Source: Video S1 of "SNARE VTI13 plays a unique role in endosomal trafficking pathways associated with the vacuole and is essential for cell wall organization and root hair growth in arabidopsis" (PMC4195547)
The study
The authors study VTI13, a member of the VTI family of vesicle-fusion (SNARE) proteins, in Arabidopsis thaliana root hairs, using a mutant, GFP-tagged lines and drugs that act on the cytoskeleton or on vesicle trafficking.

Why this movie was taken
It is the vehicle control for a set of cytoskeleton drug treatments (oryzalin against microtubules, Latrunculin B against actin). A 5-day-old seedling expressing 35S:GFP-VTI13 was kept in DMSO in liquid medium for 2 h at room temperature, then imaged live on a confocal microscope (63x oil objective). The figure legend for this experiment says the lines were vti13 mutants complemented by the construct. Green is GFP-VTI13 and shows where the tagged protein is. Three stacked panels appear to show the same root hair: GFP fluorescence (top), transmitted light (middle) and the overlay (bottom). The hair tip points right. Scale bar 10 µm. 60 frames; the frame interval is not stated and no clock is printed.

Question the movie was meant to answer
How do the GFP-VTI13-labelled structures behave over time in a root hair given vehicle alone?

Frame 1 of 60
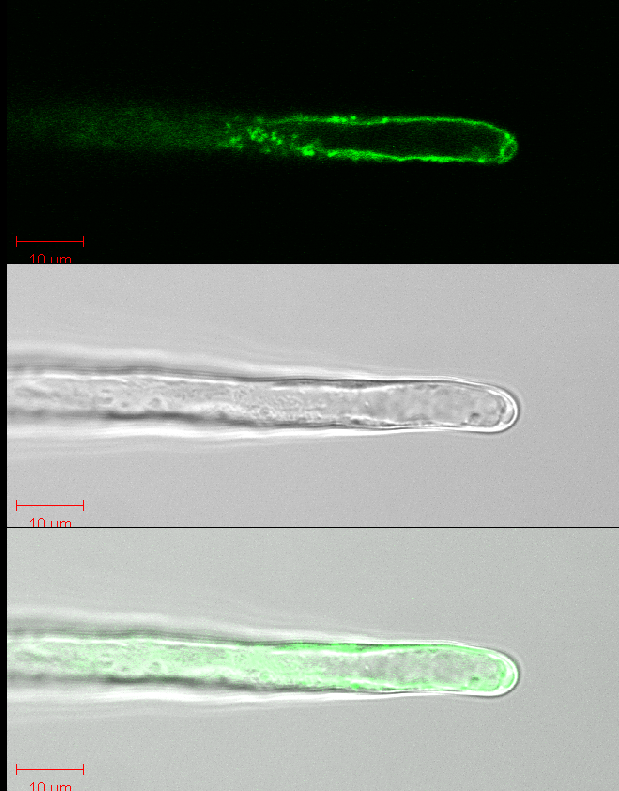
A root hair is a single epidermal cell that elongates only at its tip. Secretory vesicles deliver wall and membrane material there, actin-driven streaming carries organelles along the shank, and a large central vacuole fills most of the volume behind. VTI13 is a SNARE, one of the proteins that pair across two membranes to drive their fusion, so GFP-VTI13 marks the compartments where it resides. In other work, VTI SNAREs act on routes between the trans-Golgi network, endosomes and vacuole. This vehicle-treated hair sets the baseline for asking whether those compartments need actin or microtubules to move.

Here GFP-VTI13 outlines a long, unlabelled lumen, most likely the vacuole, so the outline is probably tonoplast, although the plasma membrane and thin cortical cytoplasm lie too close to exclude by position alone. Bright puncta cluster in the cytoplasm behind it and along its flanks, as expected of endosomes or trans-Golgi bodies. A small ring, about 2 µm across, sits in the apex and may be a small vacuole or a fold of tonoplast. The lumen reaches nearly to the tip, leaving little vesicle-rich apical cytoplasm, which suggests slow or finished growth. The hazy shank signal is probably out of focus. Motion cannot yet be judged.

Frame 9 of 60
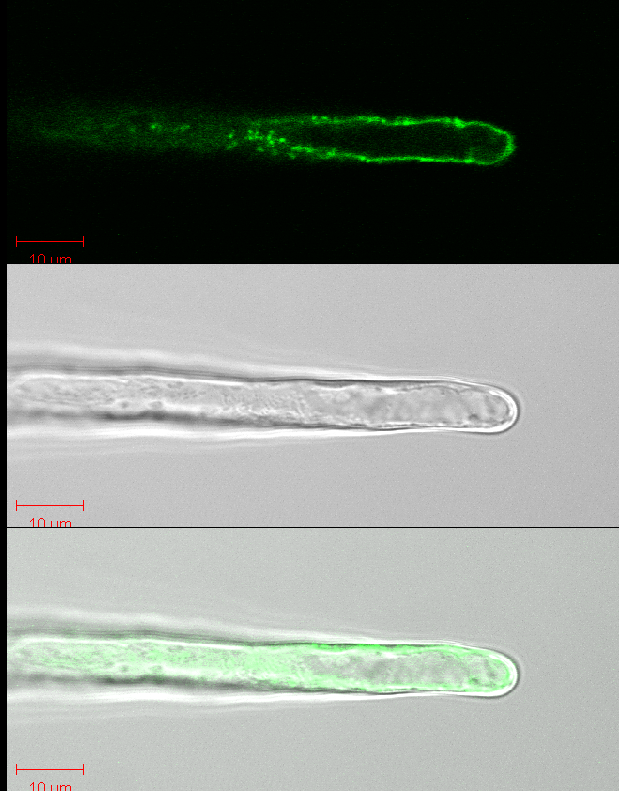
The hair is actively remodelling its GFP-VTI13 membranes while its wall stays put, as expected of a living cell with cytoplasmic streaming. The small apical ring persists to about frame 5, then loses its outline. By now GFP-VTI13 traces a broader rounded apical compartment, with a faint membrane crossing the lumen about 7 µm behind the tip. The ring may have opened into or fused with a larger vacuolar compartment, but a fold of tonoplast sliding through the optical section would look the same.

The labelled outline has also become wavy, with an inward notch on one flank where the wall remains smooth. That favours tonoplast over plasma membrane for much of this signal. Bright patches on that flank run tipward, about 8 µm by frame 7, while patches on the opposite flank move several micrometres away from the tip. Two opposed cortical lanes fit circulating streaming; in other Arabidopsis root hairs, looped actin bundles are thought to guide organelles in opposite directions along the two sides (PMC3953408). Actin-myosin transport is thus the likely driver, though untested here. Puncta behind the lumen only rearrange locally. The tip shows no measurable advance, consistent with slow or finished growth over this unknown interval.

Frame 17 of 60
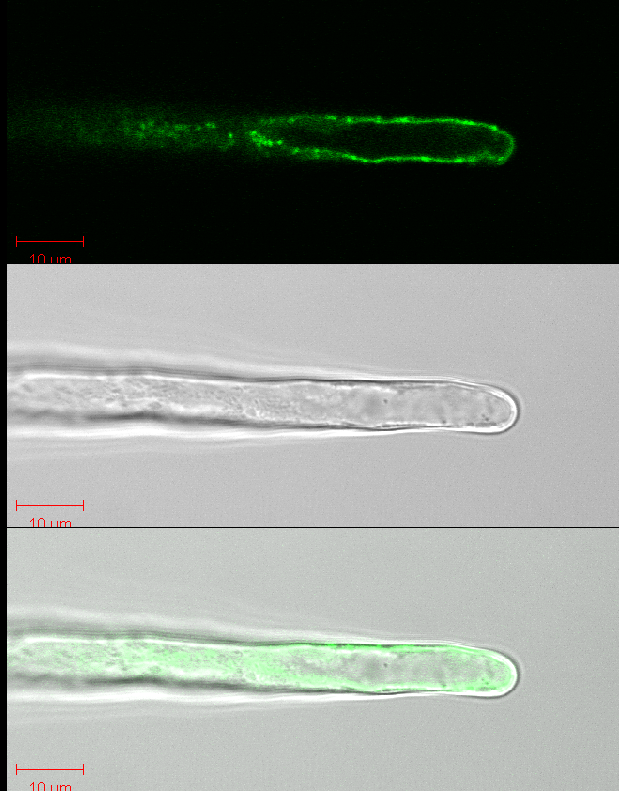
The vacuolar membranes at the apex keep reorganising, and the labelled lumen now runs almost unbroken to the tip. The faint GFP-VTI13 membrane that crossed it fades over the first few frames and does not return. At the same time the notch and bright patch on the shoulder smooth out. Fusion of an apical compartment with the main vacuole would explain this, and so would a fold or transvacuolar strand sliding out of the optical section. VTI13's presence on these membranes does not show that it drove the change. Diffuse label remains along one side of the apex, where a dark body seen in transmitted light settles against the cortex from about frame 10, so this is probably a pocket of displaced cytoplasm.

Behind the lumen, the scattered puncta gather into a tighter cluster at its tapered end. Farther back in the shank, one punctum can be followed about 3 µm toward the tip, while a pair on the same side of the lumen creeps about 1 µm the same way and puncta on the opposite flank mostly drift away from the tip. Motion in different directions and at different rates inside a stationary wall fits cytoskeleton-based transport rather than drift of the hair. The tip still does not advance.

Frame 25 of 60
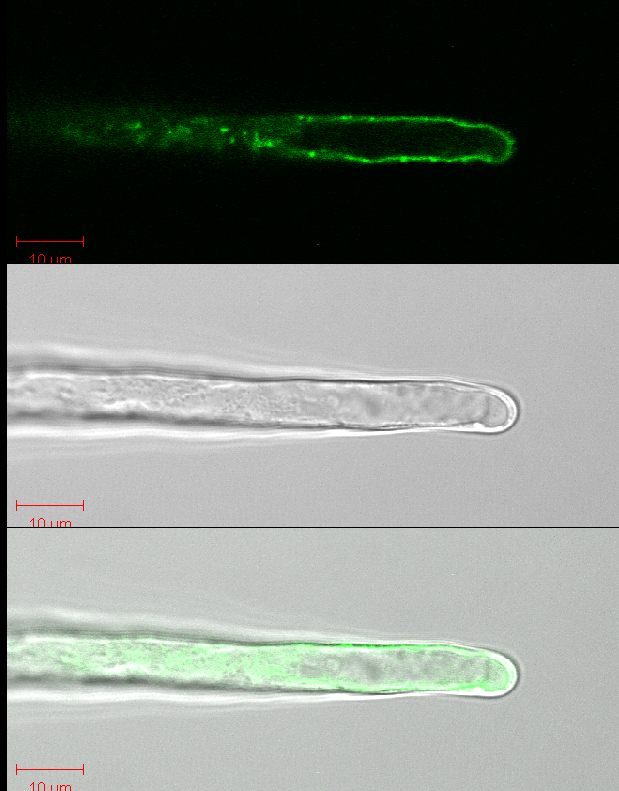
The vacuole keeps changing shape at both ends of the labelled lumen while the hair tip stays put. At the rear, the tapered end loses its crisp GFP-VTI13 outline, first along one flank, and hazy label replaces it. Cytoplasm has probably moved in as the tonoplast shifted, although a tilt of the vacuole out of the optical section would look similar. At the apex, a curved boundary about 4 to 5 µm behind the tip becomes distinct in transmitted light in the last few frames. At its foot on one flank, the labelled membrane rises inward by roughly half a micrometre over a bright body pressed against the cortex, which itself shifts about 1.5 µm away from the tip. An organelle or pocket of cytoplasm denting the tonoplast would explain the narrowing; the boundary may be a fold or a thin partition anchored there.

The puncta are not equally mobile. The shank punctum that had run tipward reaches the region behind the lumen and stops by about frame 21. The cluster at the lumen's rear changes shape but largely keeps its place. On the two flanks the drift stays opposed: a pair creeps tipward by over a micrometre on one, while a bright punctum on the body's flank moves just under a micrometre the other way. Some compartments are thus paused or tethered while others are carried.

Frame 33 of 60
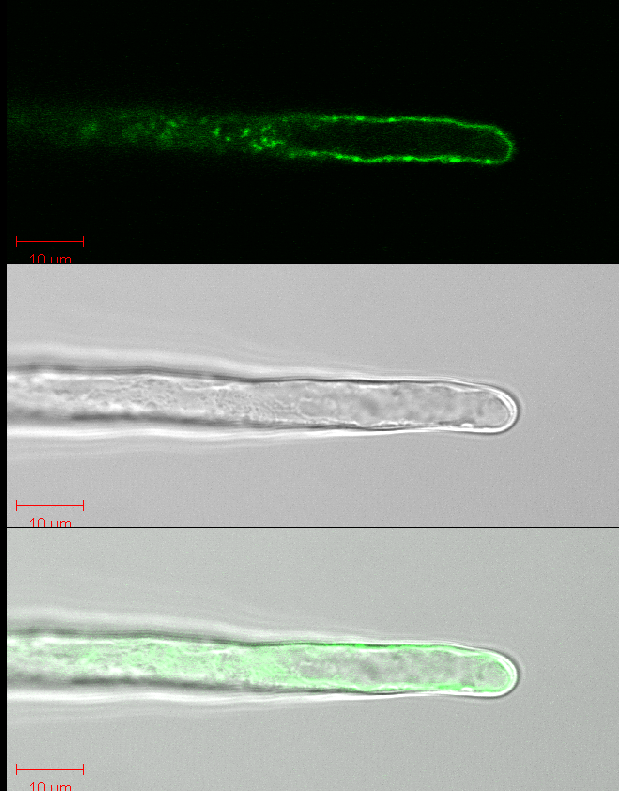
The vacuole's apical end reshapes again while GFP-VTI13 compartments behind it divide into runners and near-stationary ones. The curved boundary behind the tip loses its sharpness in transmitted light over the first few frames, but around frames 28 to 32 a faint GFP-VTI13 band crosses the lumen at about the same place, and the apical side looks slightly brighter than the rest. A thin tonoplast partition, or a fold cut obliquely, would give both signs. The bright cortical body at its foot moves another 1.5 µm or so away from the tip, and the labelled outline above it flattens.

At the rear, the tapered end is again better defined against the cytoplasm, so its earlier blurring was at least partly reversible. From about frame 27 a short line of puncta runs along one side of this end, and its members travel away from the tip at nearly 1 µm per frame, following the edge of the lumen. Two puncta just behind them shift by less than a micrometre over the same frames, and the main cluster only regroups, so neighbouring compartments plainly differ in how they are held or carried. Along the lumen the two flanks still drift in opposite directions, about 2 to 3 µm each. Farther back, crisp puncta give way to hazier patches, probably by leaving focus. The tip remains stationary.

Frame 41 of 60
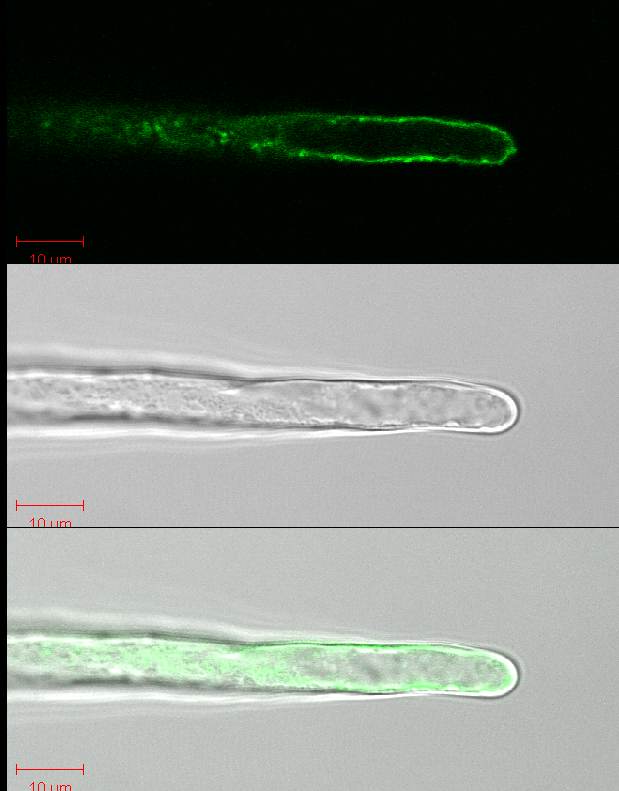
The cytoplasm and vacuole are rearranging again behind the labelled lumen, this time mainly along one flank. Around frames 38 to 40 an oblique boundary appears in transmitted light, running inward from the wall about 40 µm behind the tip, and it persists. Between it and the lumen's sharp outline, GFP-VTI13 is diffuse, and the contents look smoother than the granular cytoplasm farther back. A vacuolar lobe extending backward, with its tonoplast cut obliquely, would explain this, but so would a wedge of displaced cytoplasm.

The puncta that had been running along this side of the lumen's rear edge continue backward by about 5 µm, then slow by about frame 38 and crowd against two puncta that have moved little. The tight group there therefore forms by arrival and arrest, as if the runners met a tethering site or slower cytoplasm. The puncta cluster at the lumen's rear meanwhile thins and flattens toward the opposite flank, perhaps pushed aside. Farther back, hazy patches resolve into puncta again, so their earlier loss probably was a focus effect. Nearer the apex, the bright cortical body keeps moving away from the tip by about 2 µm, with only a shallow bend in the label above it, while a punctum on the other flank creeps tipward and halts at about frame 37. At the apex, the outline becomes more angular with a bright spot at the pole, without tip advance.

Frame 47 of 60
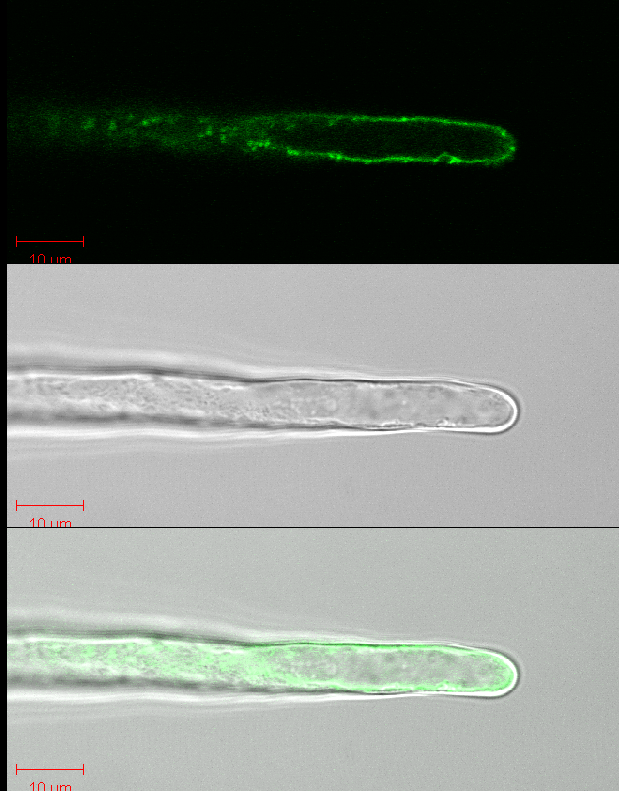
The vacuole's surface is locally dented about 10 µm behind the apex, over the bright cortical body that has been moving away from the tip. From about frame 43, GFP-VTI13 on that flank rises inward into a small peak, roughly 0.6 µm high, which sharpens and hardly moves through frames 44 to 47 beside a smooth wall. The body lies directly beneath it in transmitted light, so an organelle or pocket of cortical cytoplasm probably pushes the tonoplast inward, although a strand could pull on it. This again favours tonoplast over plasma membrane. The angular apex rounds off, and its polar bright spot gives way to several puncta.

The oblique boundary farther back persists to about frame 46, then flattens toward the wall as the dark lumen starts to extend into the space with diffuse label. That favours a vacuolar lobe there over a wedge of cytoplasm, though a shift through the optical section remains possible. The puncta cluster behind the lumen stays nearly in place and a neighbouring pair separates slightly, whereas the group farther back spreads into discrete puncta. Mobility thus still differs between compartments, without tip advance.

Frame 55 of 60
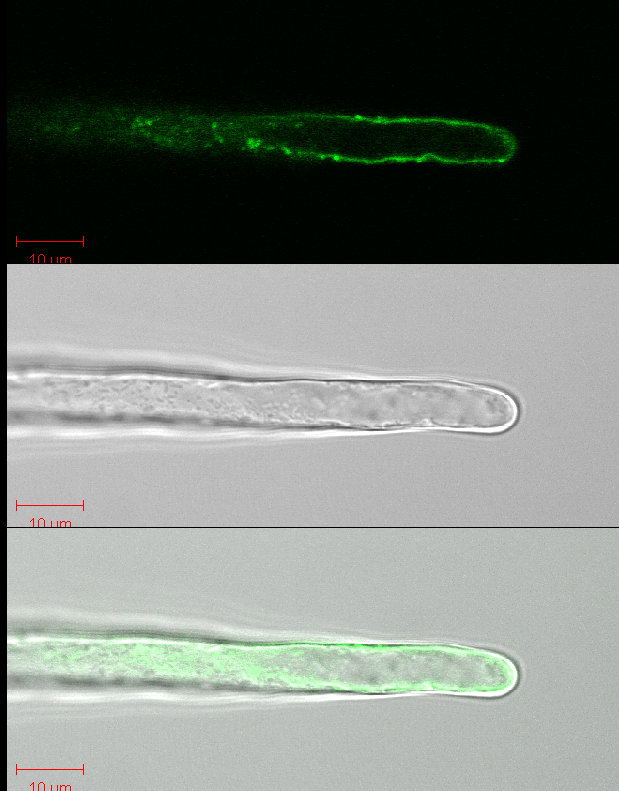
The inward fold of the vacuole proves to be mobile. The GFP-VTI13 peak and the bright body beneath it move together away from the tip, about 2.4 µm over the whole interval in small steps of roughly 0.3 µm per frame, and the peak becomes somewhat lower and broader. Their coupled motion favours an organelle or pocket of cytoplasm travelling along the cortex and denting the tonoplast as it goes. A sliding strand remains possible; one fold collapsing as another forms is unlikely, because the peak never disappears.

At the rear, the lumen's dark interior has extended about 2 µm farther back by frame 49, into the space that held diffuse label, as expected if a vacuolar lobe was growing or sliding there. The cluster at this end draws into a compact bright spot by about frame 50 and then barely moves, as do several puncta along the same flank. Clustering or tethering could explain this, but fusion cannot be resolved. On the opposite side a punctum runs away from the tip past the stationary cluster, about 7 to 8 µm between frames 48 and 55, so transport continues right beside compartments that are held. Farther back, spread-out puncta regroup while the most distant dim, probably by leaving focus as well as slow fading. At the apex, discrete puncta give way to a smoother band, still without tip advance.

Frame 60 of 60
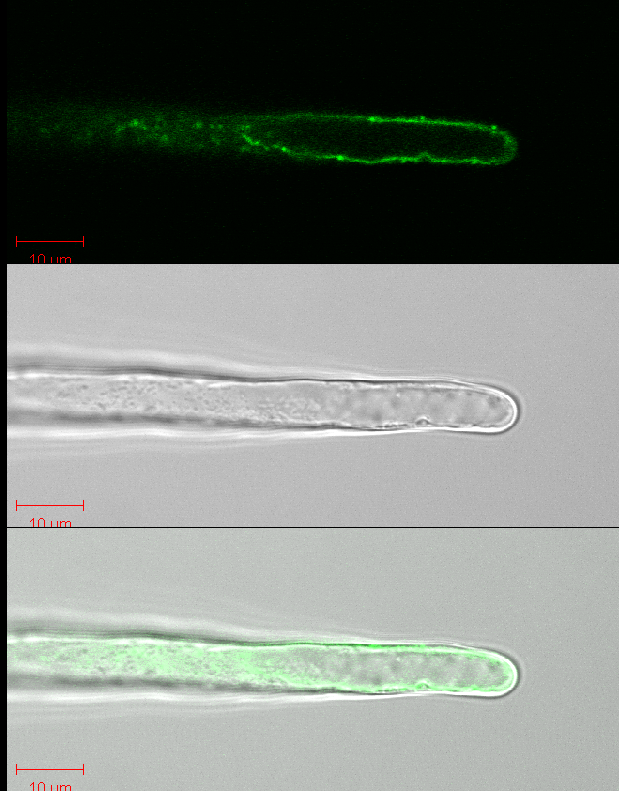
The hair ends the movie as it began, moving its internal membranes without growing. The inward fold of the vacuole creeps less than another micrometre away from the tip, more slowly than before, and sharpens again. From about frame 57 a small rounded body is distinct beneath it in transmitted light, strengthening the idea that an organelle or cytoplasmic pocket dents the tonoplast there.

Behind the lumen, the compact cluster opens by frames 58 to 60 into a short chain along the vacuole's tapered end. A separate punctum from the opposite side contributes: it runs about 7 to 8 µm away from the tip, more than 1 µm per frame, and reaches the end of the chain by frame 60. That suggests grouped, separable compartments gathered along the tonoplast rather than one fused body, though label on a re-formed tonoplast edge could contribute. On the flank opposite the fold, a bright patch moves about 2 µm tipward, mostly by frame 57, then stalls, while puncta on the fold's own flank hardly move.

The vehicle baseline is thus a remodelling vacuole with intermittently mobile puncta, some running directionally and others held. Actin or microtubule dependence needs the drug movies, and speeds need the frame interval.

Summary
A root hair elongates by fusing secretory vesicles at its tip, while a large vacuole fills much of the cell and cytoplasmic transport keeps organelles moving. VTI13 is a SNARE, so GFP-VTI13 reports membranes where this fusion machinery resides. Throughout, it labels puncta, probably endosomes or trans-Golgi bodies, and the boundary of a lumen that is most likely the vacuole.

That boundary keeps remodelling. A small apical ring (frames 1 to 5) loses its outline, a faint membrane crossing the lumen at frame 9 is gone by frame 17, and another faint band crosses about 5 µm behind the tip around frames 28 to 32. From about frame 20 a cortical body moves steadily away from the tip, roughly 10 µm by frame 60. The labelled membrane bends inward over it at frames 22 to 29 and again, more sharply, from frame 43. Puncta drift tipward along one flank and away from the tip along the other, while the cluster behind the lumen regroups in place. The tip never measurably advances, so this activity accompanies maintenance or finished growth rather than visible elongation.

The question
Largely answered for this one hair, except for speed. With vehicle alone, GFP-VTI13 structures remain present and dynamic. Many puncta can be followed for ten frames or more. Some run directionally: along one flank tipward by about 5 µm (frames 9 to 30), along the other away from the tip, and around the lumen's rear edge at about 1 µm per frame (frames 28 to 38, 48 to 60). Others shift by a micrometre or less over several frames, and runners stop and crowd beside them. The labelled vacuolar outline bends and its rear end extends backward by frame 49. Speeds in real time cannot be given because the frame interval is unknown, and puncta leave focus while the label slowly dims by about a quarter. One control hair cannot show which cytoskeleton is required. In the paper's companion movies, puncta still travel after oryzalin but mostly stay in place after Latrunculin B, which points to actin; each is a single hair, with no stated frame interval.

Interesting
1. The inward fold probably forms over an organelle or cytoplasmic pocket travelling along the cortex. The body and the dent move together for about 3.5 µm (frames 43 to 60), and the body is visible well before the dent sharpens. Confidence is moderate to high that the two are linked; what the body is remains unknown. Imaging tonoplast and organelle markers together in fast z-stacks would test this.

2. The apical ring and crossing membranes may be small vacuolar compartments or partitions that merge with the main vacuole. Confidence is low to moderate. Folds leaving the section would look the same, but in the paper's other vehicle movie two bright GFP-VTI13 partitions cross the lumen and disappear, one of them leaving a tangle at its foot. Volumetric imaging with a luminal dye could show whether contents mix, and comparison with uncomplemented *vti13* hairs could ask whether VTI13 matters.

3. The opposed drift on the two flanks looks like circulating streaming, for which looped actin bundles are a proposed track in root hairs (PMC3953408), with slow or tethered compartments gathered where the lumen ends. Confidence is moderate for the opposed drift and low for tethering. Faster 3D tracking with endosome, trans-Golgi and actin markers would separate tethering from slow streaming.

